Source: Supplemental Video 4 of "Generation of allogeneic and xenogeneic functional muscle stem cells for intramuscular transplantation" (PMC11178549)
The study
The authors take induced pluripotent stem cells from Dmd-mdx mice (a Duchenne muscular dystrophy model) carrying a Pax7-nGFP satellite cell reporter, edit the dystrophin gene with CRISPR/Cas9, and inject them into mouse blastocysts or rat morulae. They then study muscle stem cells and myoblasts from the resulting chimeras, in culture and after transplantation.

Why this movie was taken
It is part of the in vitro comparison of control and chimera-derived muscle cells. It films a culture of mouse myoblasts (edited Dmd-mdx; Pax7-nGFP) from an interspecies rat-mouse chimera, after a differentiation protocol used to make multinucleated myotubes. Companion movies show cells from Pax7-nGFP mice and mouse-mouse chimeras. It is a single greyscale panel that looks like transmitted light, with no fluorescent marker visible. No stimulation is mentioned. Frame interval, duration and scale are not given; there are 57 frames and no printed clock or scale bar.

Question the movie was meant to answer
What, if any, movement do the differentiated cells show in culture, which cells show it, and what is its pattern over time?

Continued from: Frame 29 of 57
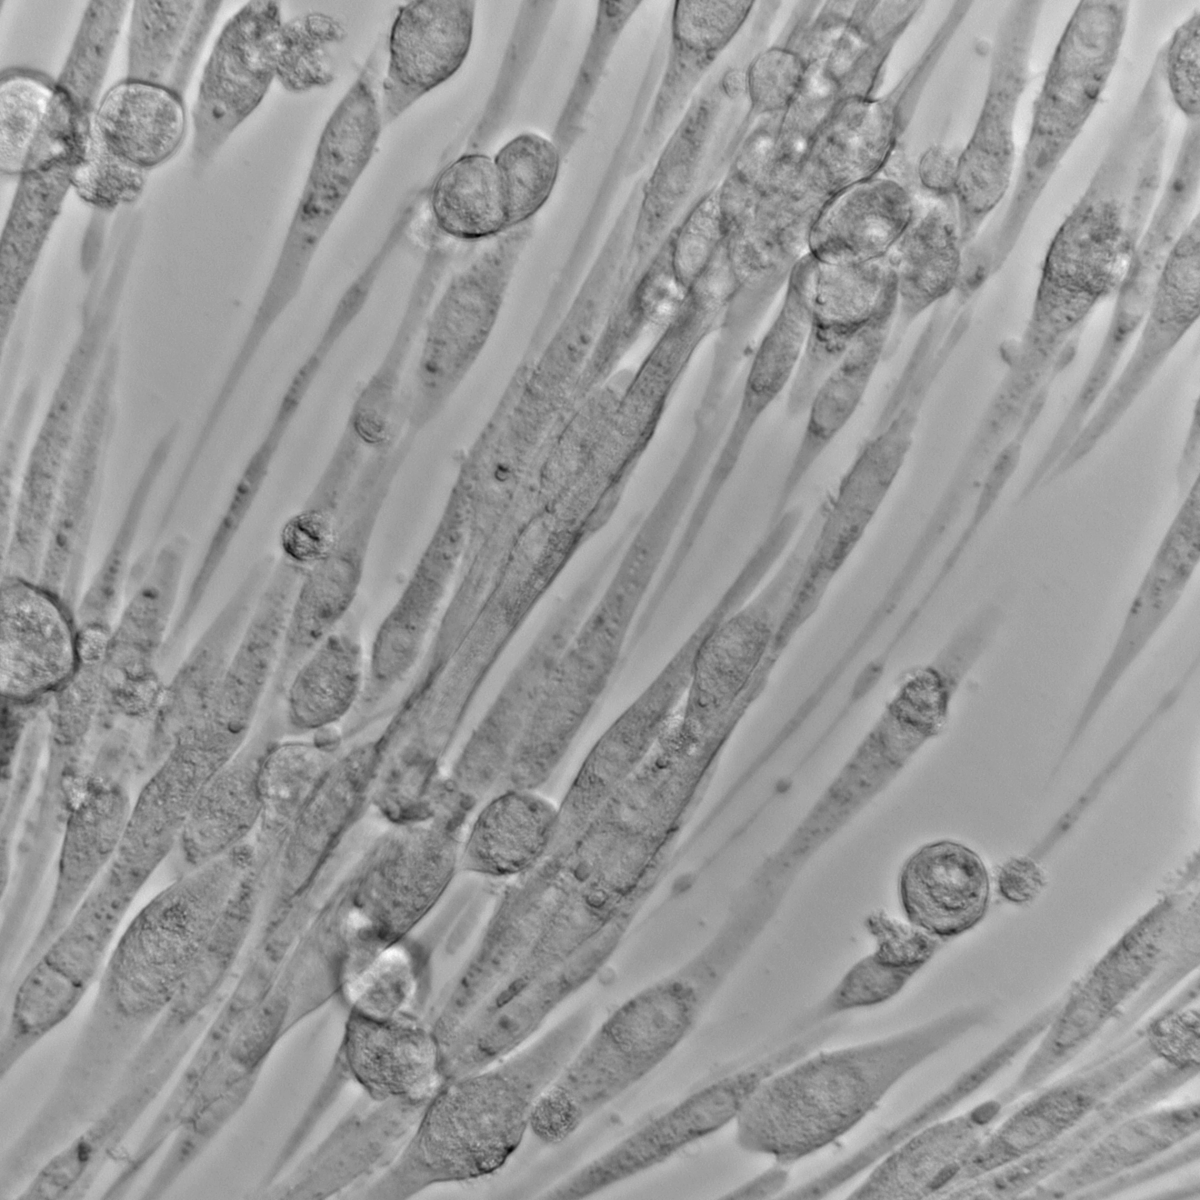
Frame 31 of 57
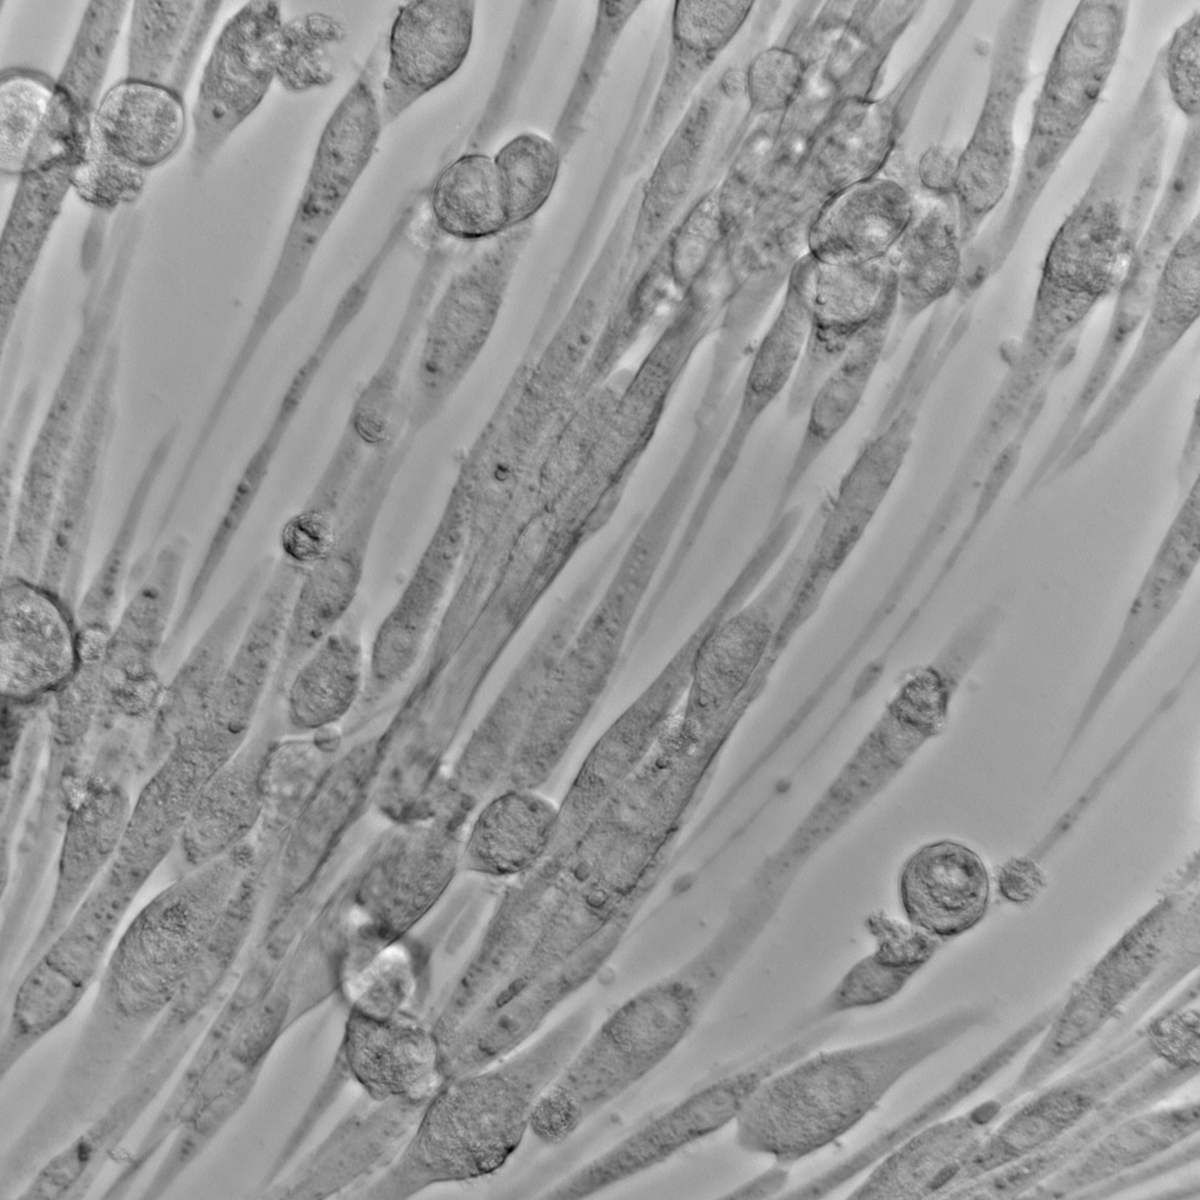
The active myotube is still twitching, and these frames catch it in motion rather than at full shortening or rest. At frame 30 the cells on its upper end are streaked along the axis and already partly pulled inward, while the attached material at the lower end is smeared but has not yet moved in, so a twitch is probably just starting. By 31 the upper clump is mostly back and sharper, while the lower end is still drawn in and spread: the twitch is probably relaxing from the upper end first.

The alternation has not broken. The stage caught has kept slipping earlier, from shortened to just starting in one set of alternate frames and from nearly relaxed to still relaxing in the other. That is what a regular beat slightly longer than the sampling pattern would give, although the true rate stays unknown.

The upper end leads in both frames, as it did around frames 15 to 18. Spreading excitation or slack taken up in turn could cause this, as could two linked tubes firing in order. Streaking confined to the strand, beside sharp, still neighbours, shows that the fast motion is local rather than a focus shift.

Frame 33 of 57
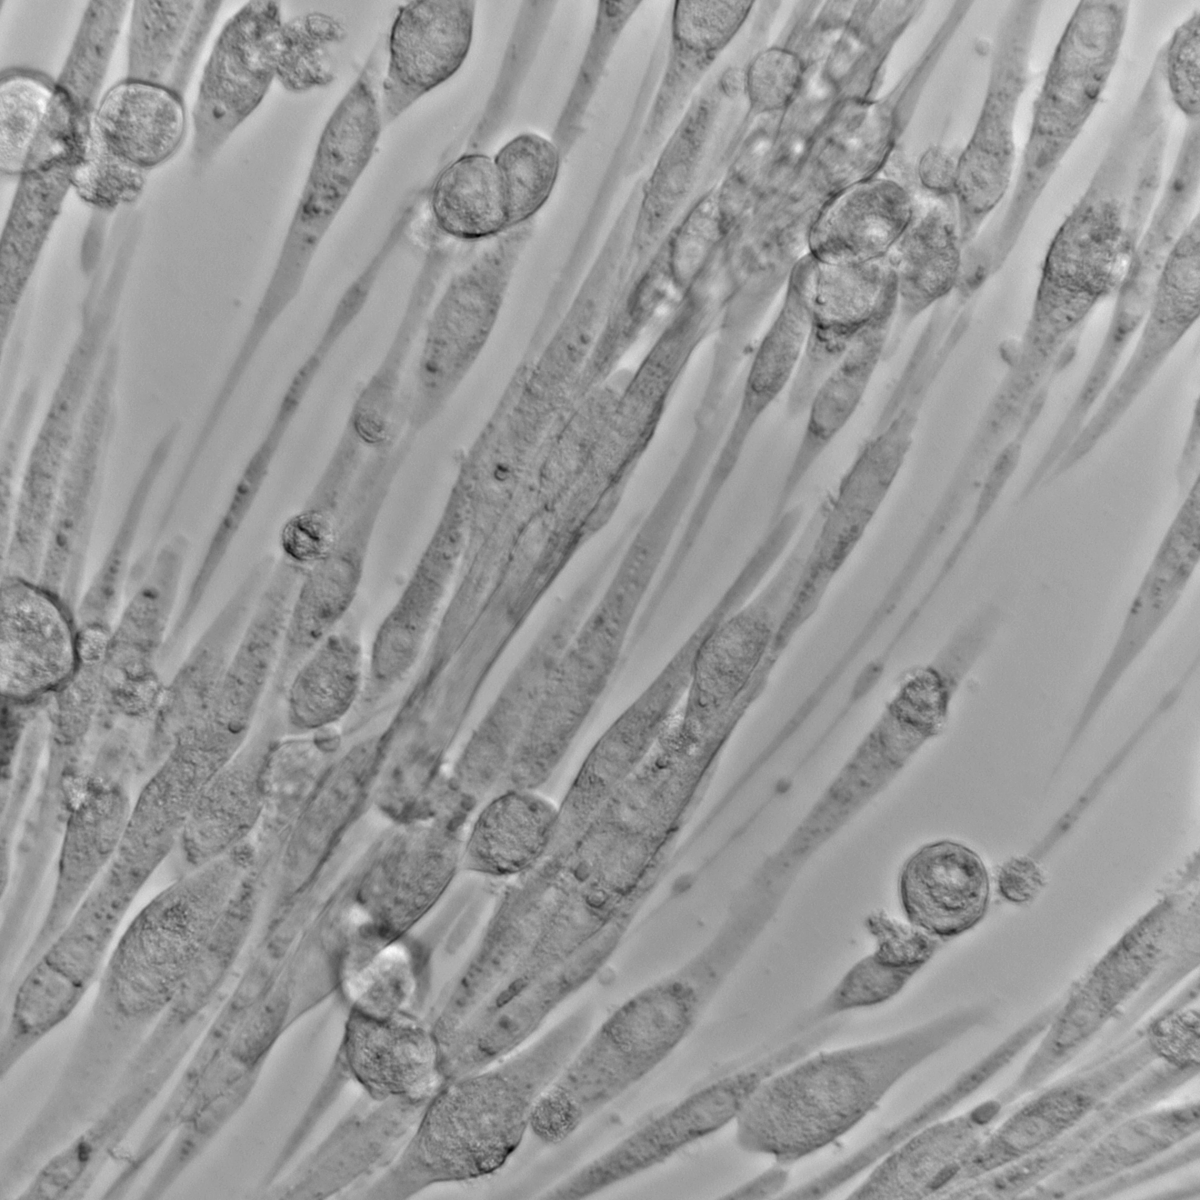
The active myotube goes through one more twitch, again with its upper end ahead. At frame 32 the cells riding on the upper end are streaked along the axis, while the attached material at the lower end is compact and only slightly blurred, so the frame probably catches a twitch just beginning above. At 33 the lower end is drawn well in and smeared, while the upper cells, also streaked, are already more than halfway back out: the upper end is probably relaxing while the lower end is still near its full pull.

The compact posture at 32 therefore does not contradict rest at the lower end; the twitch has simply not reached it. Compared with 30 and 31, each frame shows a slightly earlier stage, which continues the slow slip of a regular beat against the sampling.

A consistent lead fits one tube in which excitation or tension passes from the upper part downward, or linked tubes with a fixed order. Calcium is probably cycling underneath, although it is not measured. Neighbouring myotubes and spindle cells remain still.

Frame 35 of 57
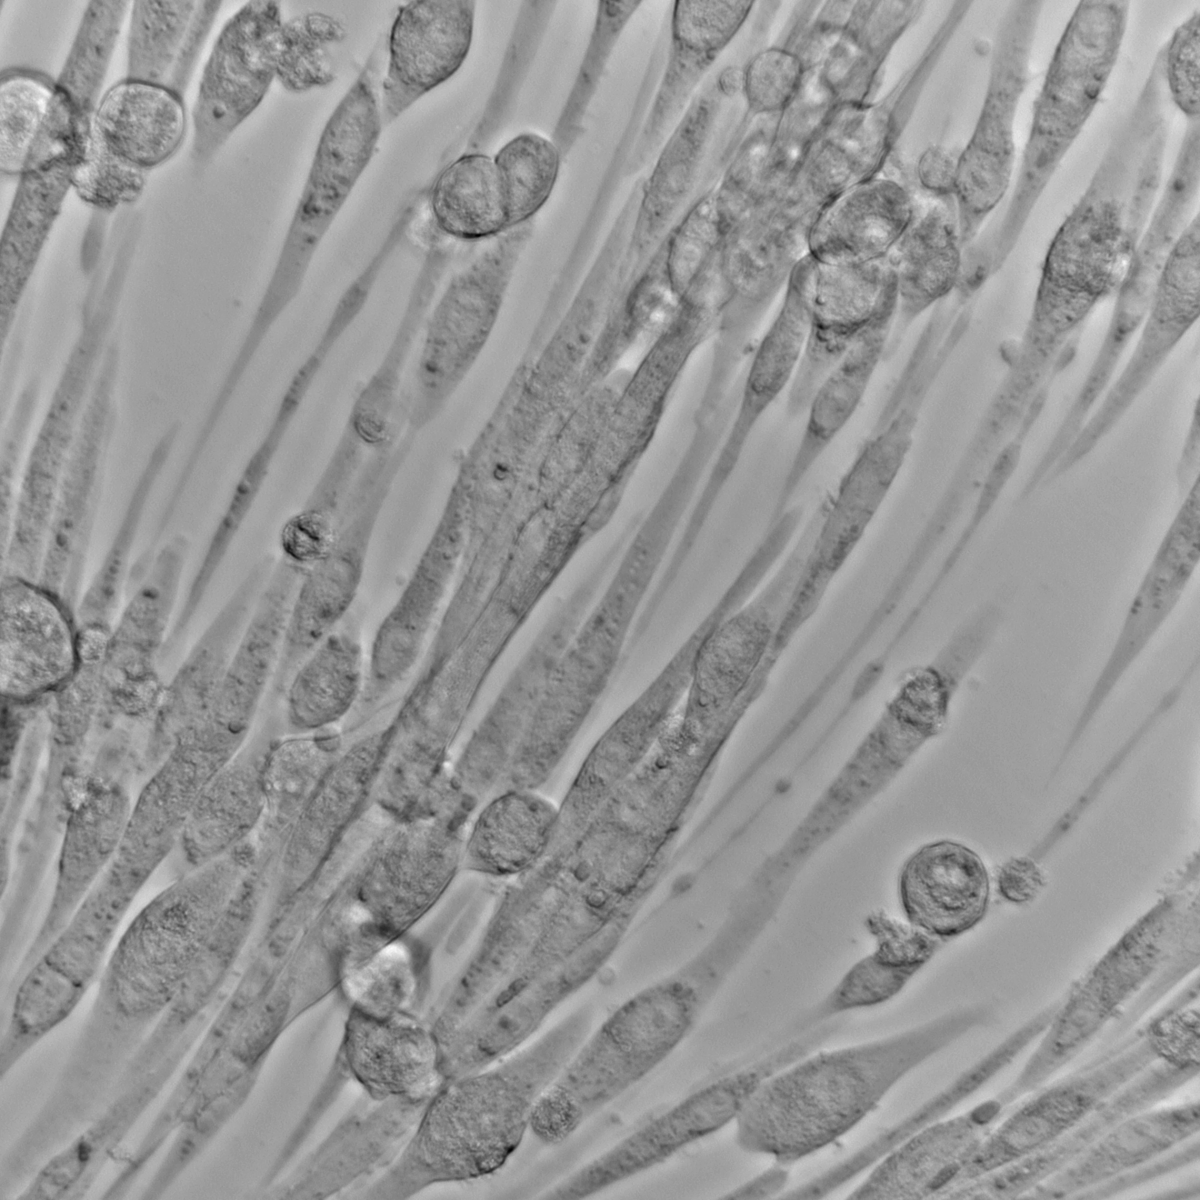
The active myotube relaxes and then shortens fully again, giving a clearer view of its mechanics. At frame 34 the upper cells are back out, the lower material is compact and the tube edge beside it crisp, so the relaxation under way at 33 is over. By 35 both ends are strongly drawn toward each other and fairly sharp, so this frame catches the tube near full shortening, when little is moving. The spread shape of the lower material is therefore a real contracted posture, not only blur from fast movement.

The ends look matched at 34 and 35 because the tube is near rest or near its peak; a lead by one end shows only while the tube is moving, as at 30 to 33. These frames neither support nor weaken the upper-end lead.

Even at 34 the lower end stays about a quarter of a full stroke inward of where it rested at frame 19, so some shortening is being carried over between beats. Residual calcium or slow recoil of the attachments could explain it; neither is measured. Neighbouring myotubes and spindle cells stay still, so prolonged beating has still not recruited them.

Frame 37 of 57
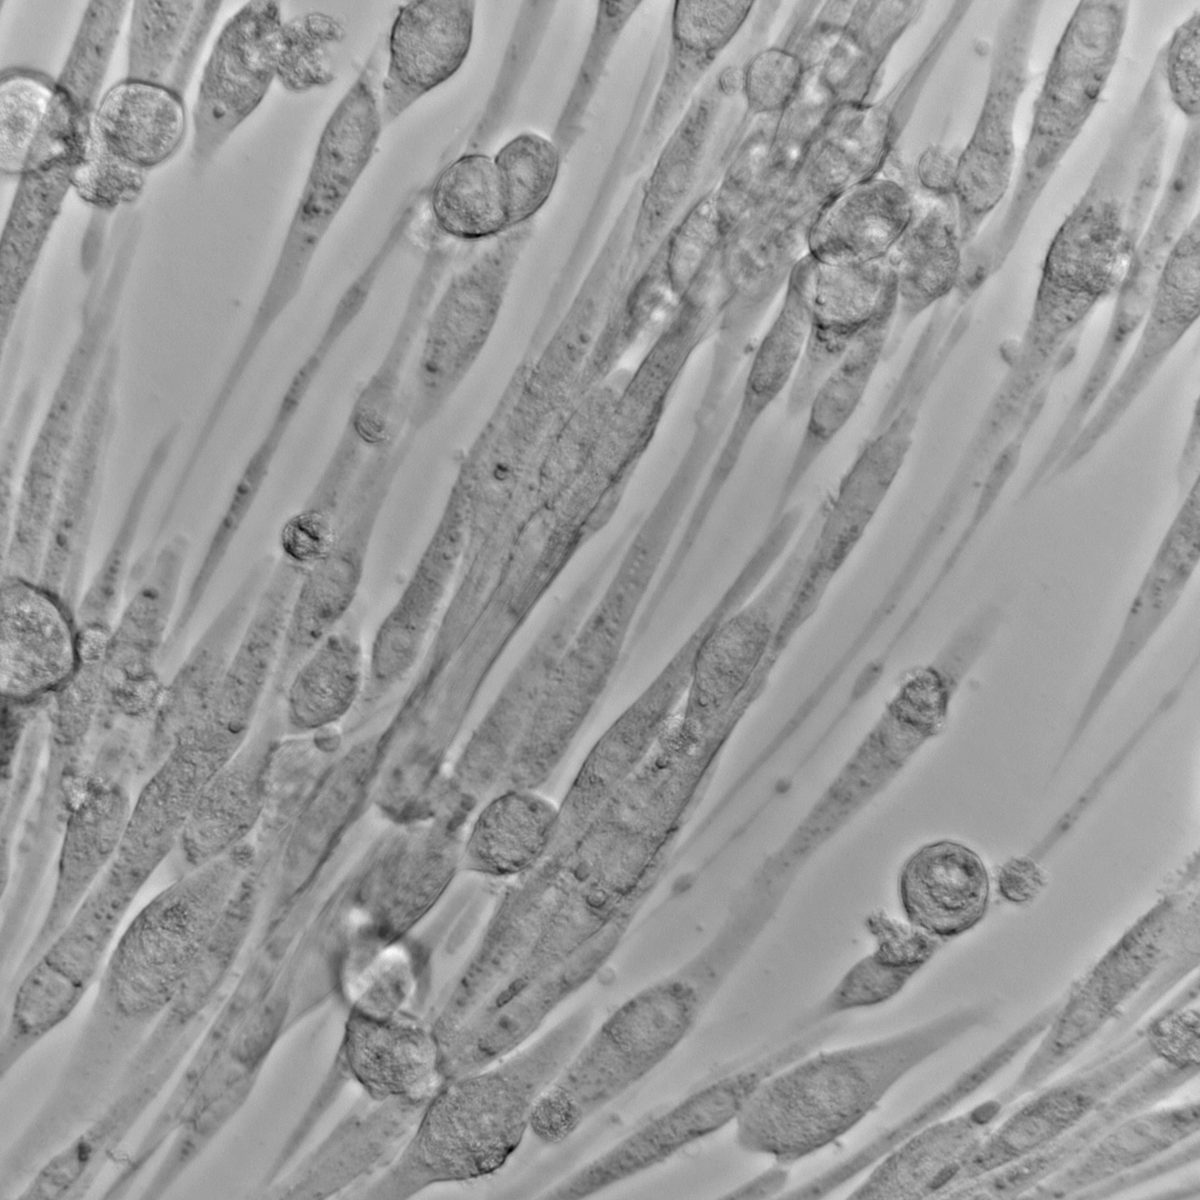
The active myotube relaxes by frame 36 and is shortening again at 37. At 36 the attached material near its lower end is compact and the small refractile cell on its upper end has moved outward, the same pairing as in earlier relaxations. By 37 the refractile cell is back near its frame 35 position.

Frame 37 probably catches the lower end in mid-stroke. The upper clump is already almost fully pulled in and fairly sharp, while the attached material, the cell body below it and the strand continuing past them are streaked and only a little over halfway to the frame 35 position. An upper end that has nearly finished while the lower end is still moving is what an upper-end lead predicts, so this strengthens the reading from frames 30 to 33. A second, linked tube could still produce the order.

The streaking shows that the moving strand extends well beyond the attached material. The tube's outer edge below the clump is broken into small folds, as at 28. Nearby myotubes stay sharp, so the pull is still local, probably driven by calcium release that is not measured here.

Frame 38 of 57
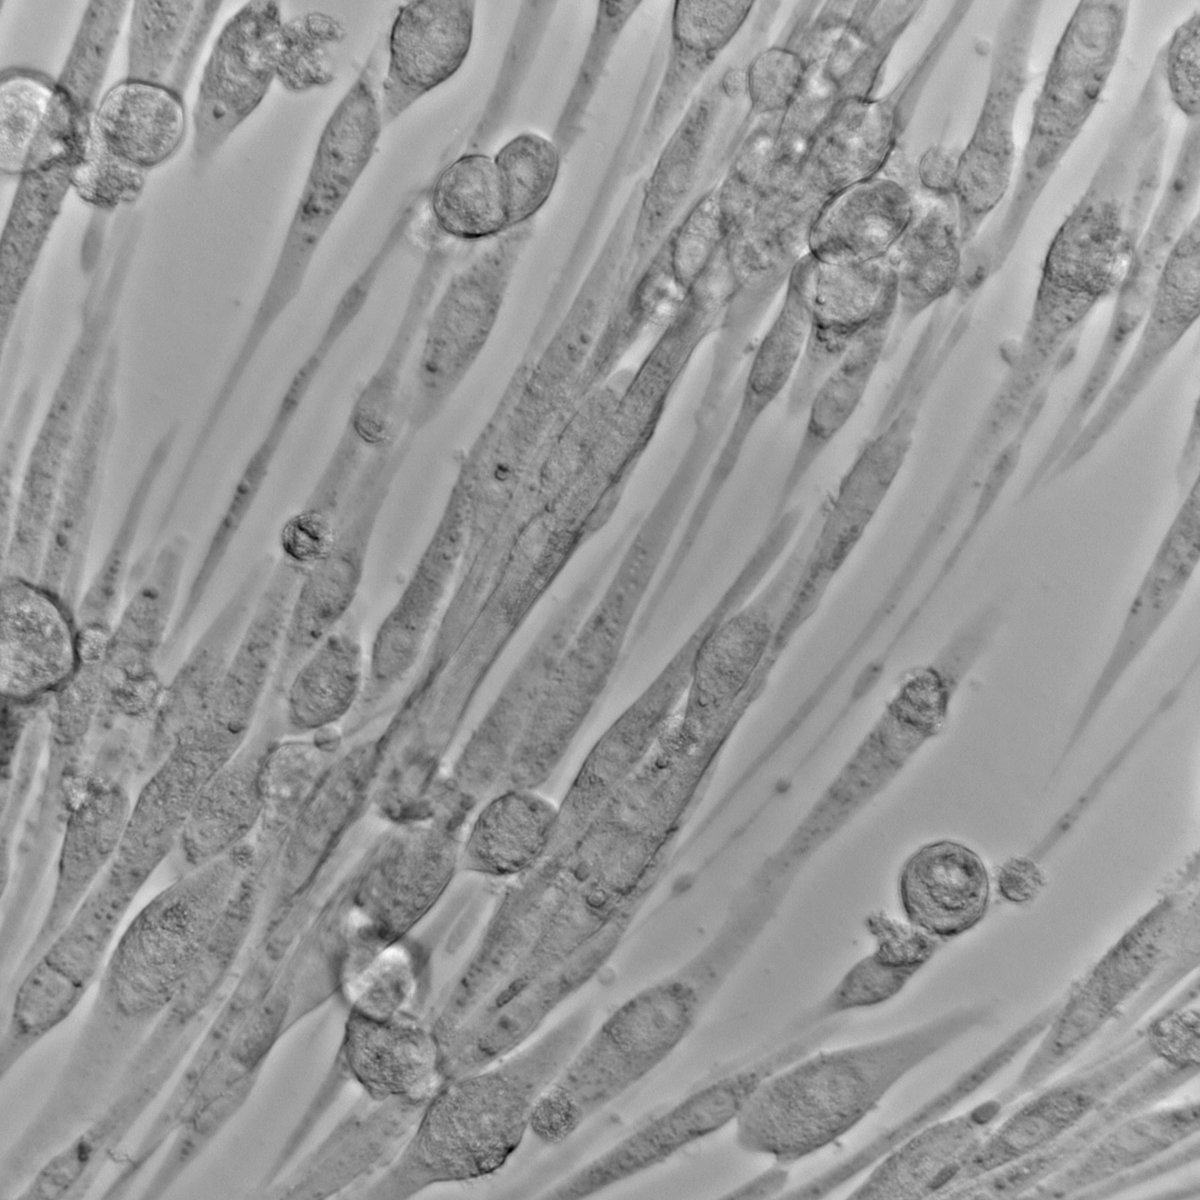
The active myotube is relaxing, partway through the end of a twitch. The small refractile cell on its upper end has moved outward close to its resting place, while the attached material at the lower end is still smeared and about halfway through its stroke. The upper end is again ahead, now in relaxation, so it probably leads at both the start and the finish of a twitch.

The tube's outer edge below the upper clump, wrinkled at 37, is smoother and straighter at 38. This repeats the change at frame 29 and fits a surface membrane that buckles when the tube shortens and is pulled taut as that part lengthens. Myosin is probably releasing actin as calcium is pumped back into the sarcoplasmic reticulum, with elastic recoil restoring length; calcium is unmeasured.

The pale rounded cell beside the lower bundle partly regains its outline, probably passively. A small dark granule in the adjacent broad myotube stays put, so even that close neighbour is barely strained.

